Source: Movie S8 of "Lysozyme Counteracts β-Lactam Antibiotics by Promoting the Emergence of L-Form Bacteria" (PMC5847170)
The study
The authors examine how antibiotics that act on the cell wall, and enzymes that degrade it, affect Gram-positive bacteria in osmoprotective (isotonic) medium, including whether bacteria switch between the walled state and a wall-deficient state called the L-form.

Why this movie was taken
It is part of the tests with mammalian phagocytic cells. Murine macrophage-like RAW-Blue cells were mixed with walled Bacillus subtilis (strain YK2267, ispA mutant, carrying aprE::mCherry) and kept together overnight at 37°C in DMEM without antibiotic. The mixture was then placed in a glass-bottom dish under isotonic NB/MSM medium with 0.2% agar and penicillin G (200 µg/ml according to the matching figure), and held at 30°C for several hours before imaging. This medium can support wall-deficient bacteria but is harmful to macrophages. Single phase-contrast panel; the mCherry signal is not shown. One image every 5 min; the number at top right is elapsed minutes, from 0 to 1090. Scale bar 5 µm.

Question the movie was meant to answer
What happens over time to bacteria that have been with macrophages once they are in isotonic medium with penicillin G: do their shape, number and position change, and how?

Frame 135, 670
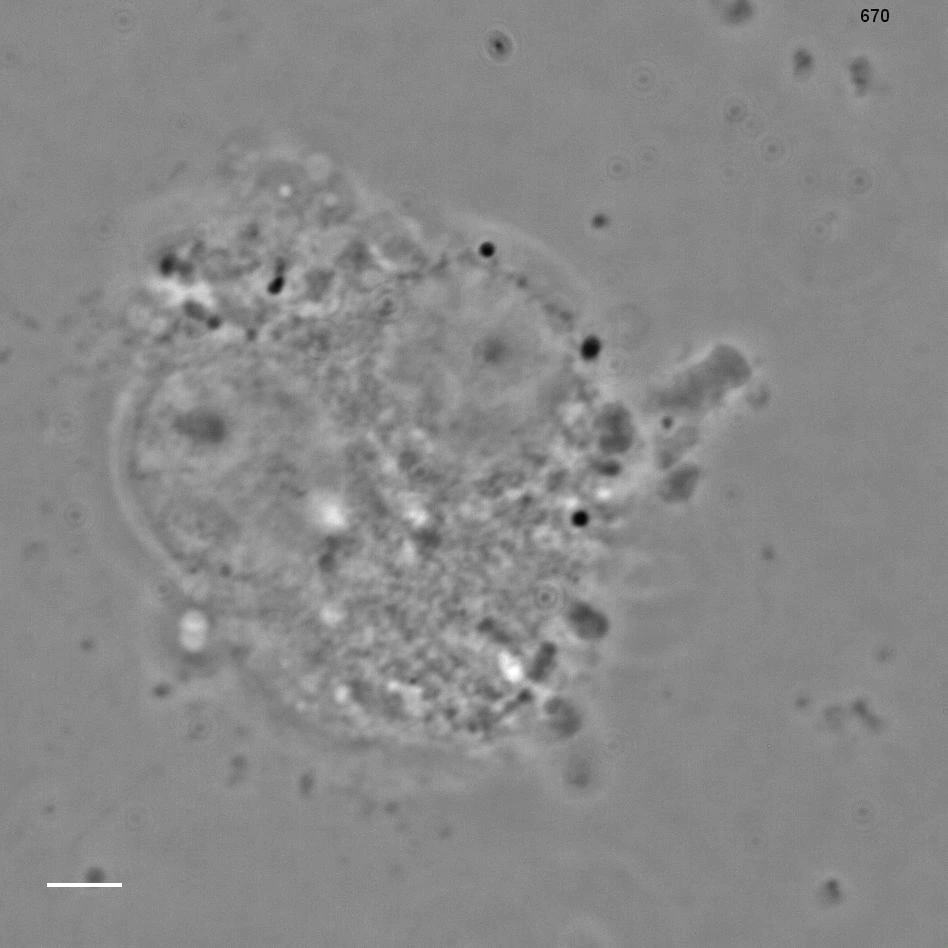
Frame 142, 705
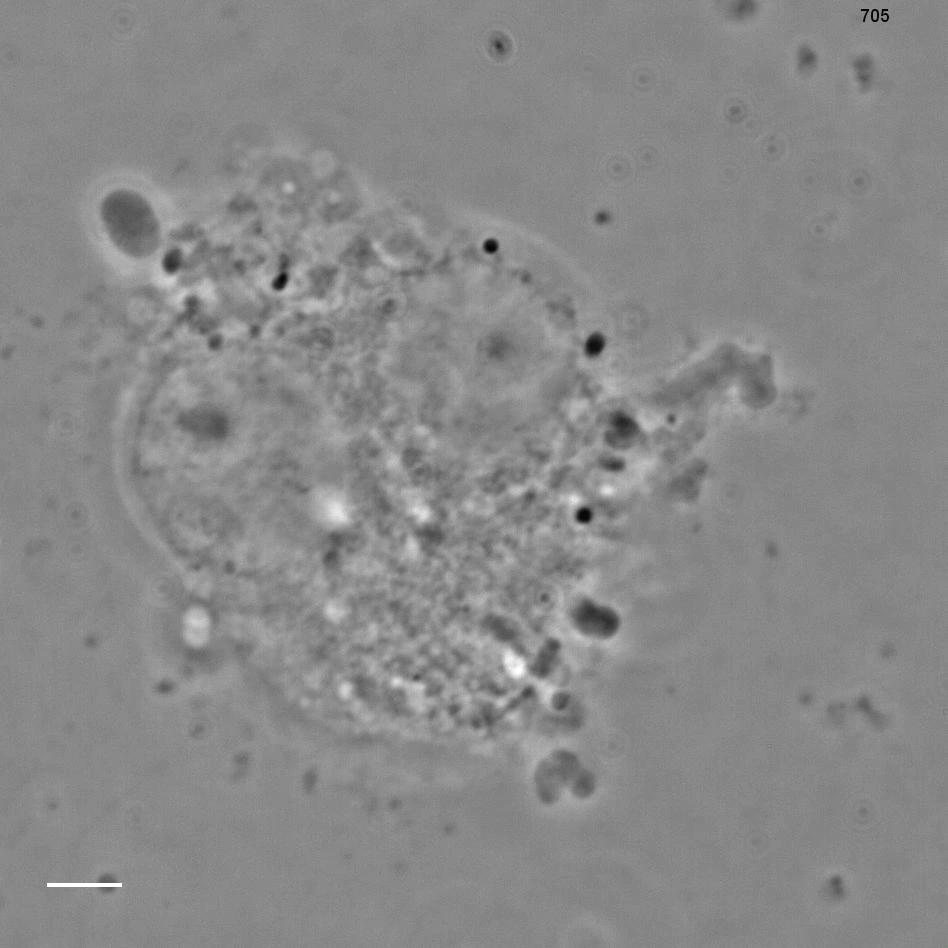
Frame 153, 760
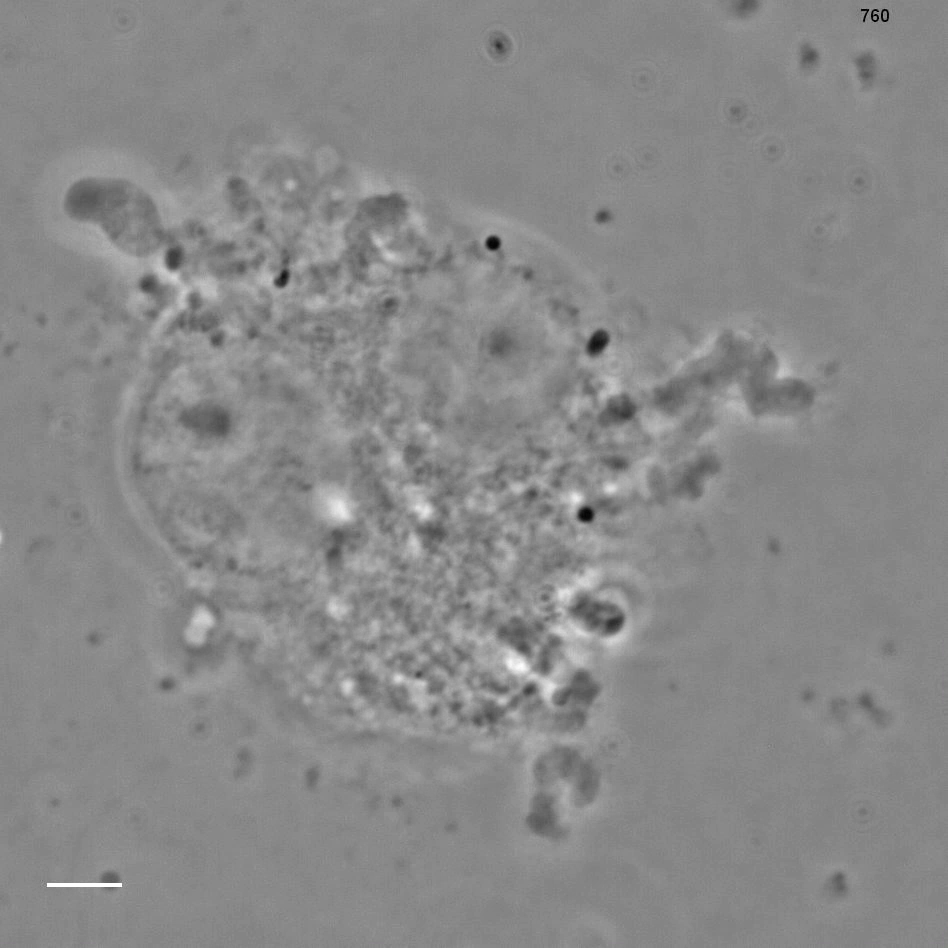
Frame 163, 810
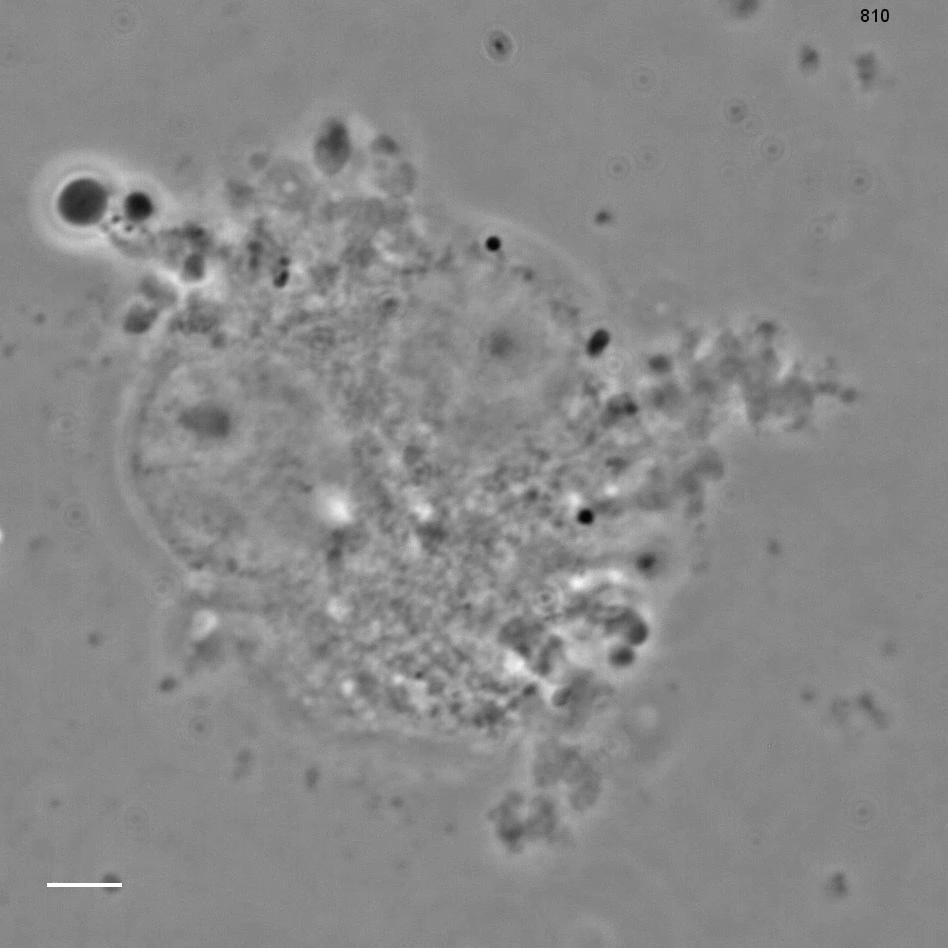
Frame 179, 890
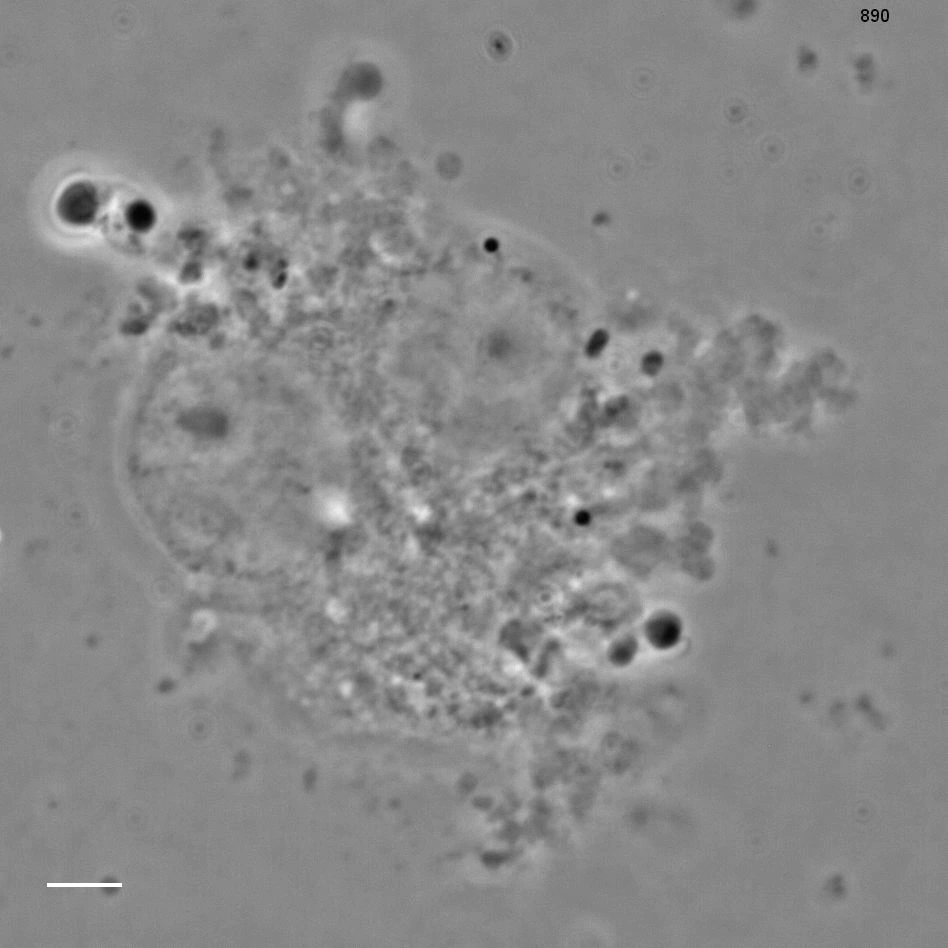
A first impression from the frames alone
An L-form seems to leave a rimmed compartment and leave an empty loop behind. Seen: a dark body darkens and becomes segmented, and by about frames 150-153 it lies inside bright crescents with a roughly circular outline around them. From about frame 162 a dense lobe and a bead sit outside this outline. By frames 169-181 a pale loop several µm wide remains where the body was, and it later fades, while the expelled part rounds into the dense sphere. The notes record a pale vesicle and a spreading lobe but not this sequence. Inference: the cell may have grown inside a bounding membrane (phagosome remnant, macrophage bleb or its own leaky outer part) and squeezed out, leaving a shell. This would bear on whether founders lay inside the macrophage. Alternatives are halo from a thick cell, or partial lysis of a multilobed L-form.

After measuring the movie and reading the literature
Bacterium splits and leaves a pale outline behind
In one event at the edge of a dead macrophage, a wall-less bacterium partly turns pale inside a thin fixed outline and its dense parts later appear outside and round up; one bacterium already outside the macrophage breaks up in a partly similar way, so a host compartment is not required, though it was not tested directly.

The decisive test, whose membrane the outline is, cannot be run: the movie has no membrane or phagosome marker and mCherry is printed only for 0 and 1100 min. What follows rests on one event in one macrophage.

At the lower right margin a smooth dark L-form grows to 3.4 µm2 by frame 142. The first reader saw it become segmented inside a rim, leave, and abandon an empty loop. The elements are real but order and geometry differ. The rim has a faint precursor from about frame 136 and sharpens at frames 143-145, about 95 minutes before the dense parts leave. Over the same frames the part of the body within the outline turns pale: darkness inside falls from 24,743 to 10,557 by frame 147, while outside it dips and recovers. Only about 45% of the dark area lay inside just before, and 15-22% afterwards, so the body was not enclosed. At frames 162-163 a dense lobe and a bead appear outside, and the lobe rounds up by frame 174. The rim keeps its place and outlasts the body, though its look changes briefly as the lobes leave. It is therefore not a halo moving with the cell. As a null, 5 of 1,994 other positions show an equal step in contrast; the strongest lie mainly at another growing L-form cluster.

Is a host compartment needed? One L-form already outside the macrophage becomes mottled and, between frames 156 and 157, turns into two dense spheres with two beads in a faint outline. That match is partial: its outline lasts less well. A small pale loop forms without macrophages in one of four other movies, S3, and the full sequence appears in none of the four. Fig 7E(i) shows an L-form, of S. aureus, with a large pale body inside.

The simplest reading, at about 60%, is that a multilobed L-form lost density in one part while other lobes pinched off and condensed. A host remnant remains at about 20% and an overlapping pale L-form at about 15%. The printed mCherry signal at the loop site at 1100 min fits a bacterial origin but is late and may come from other cells.

The paper reports escape and L-form growth. Fig 6C skips from 700 to 900 min, so this event is filmed but not discussed. Listeria L-forms with pale and dense vesicles, released on mother-cell burst, are the nearest known case. I call this a new case of a known kind.

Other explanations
(a) Host compartment (phagosome remnant or macrophage bleb): about 20%. FOR: at the macrophage margin, near-fixed and long-lived rim, a faint precursor from about frame 136, dense lobes outside in one step; Fig 6A-B show bacteria in vacuoles and Fig 7A draws L-forms inside one. AGAINST: rim is strong only when the body pales; most dark area lies outside it (78-85% at 147-157); 1 site outside the macrophage breaks up in a partly similar way. Not tested directly.
(b) Separate pale or defocused L-form lying over the body: about 15%. FOR: overlapping pale lobes and defocused discs are common here, a faint precursor exists, and 4 of the 5 strongest null steps lie at the left/upper-left growing cluster. AGAINST: darkness inside falls as the rim sharpens and the rim outlasts the body.
(c) Old wall left by an escaping protoplast: about 4%. FOR: such escape is normal in the paper and Movie S1. AGAINST: too wide and round for a rod sacculus, late, beside the body.
(d) Halo, drift or focus artefact: about 1%. Rim outlasts the body; background 135-136 and focus measure 1.3-1.8 are steady.

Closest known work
Nearest: PMC5123018 (opened): Listeria L-forms with medium-like pale primary vesicles and dense secondary ones, released when the mother cell bursts. Same: pale bounded space next to dense bodies. Left as new: B. subtilis, at a dead macrophage margin, with a long-lived outline followed for over 70 frames; n = 1.
PMC3368840 (opened): Listeria L-form mother cell collapses and releases intact vesicles. Differs: no macrophage, dyes used.
PMC7264237 (opened): enlarged protoplasts and spheroplasts form vacuoles; an artificial vacuole survives cell collapse. Differs: species, micromanipulation.
PMC4033035 (opened): Listeria L-forms in macrophages, argued not to escape the phagosome. Bears on the host rival only.
PMC9981463 (abstract only): turgor-driven extrusion of Listeria L-forms after endolysin; bears on the wall rival.

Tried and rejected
Travelling halo: rejected. Drift and focus: checked. Whole body enclosed then expelled: not supported by overlap. Plain intensity correlation of the rim region: discarded, it is 0.86-0.89 before the rim exists and so does not discriminate; replaced by the band-passed test. Rim unchanged throughout: withdrawn, it changes look at 163-164. Rim absent before 143: withdrawn, a faint precursor exists. Conservation of darkness: not usable, since it rises from 28,011 (frame 136) to about 80,000 (178) as the sphere condenses. Controls: S1 escape from rods, S2 fading rods, S4 dense spheres and pale lobes without a clear loop at the magnification viewed.

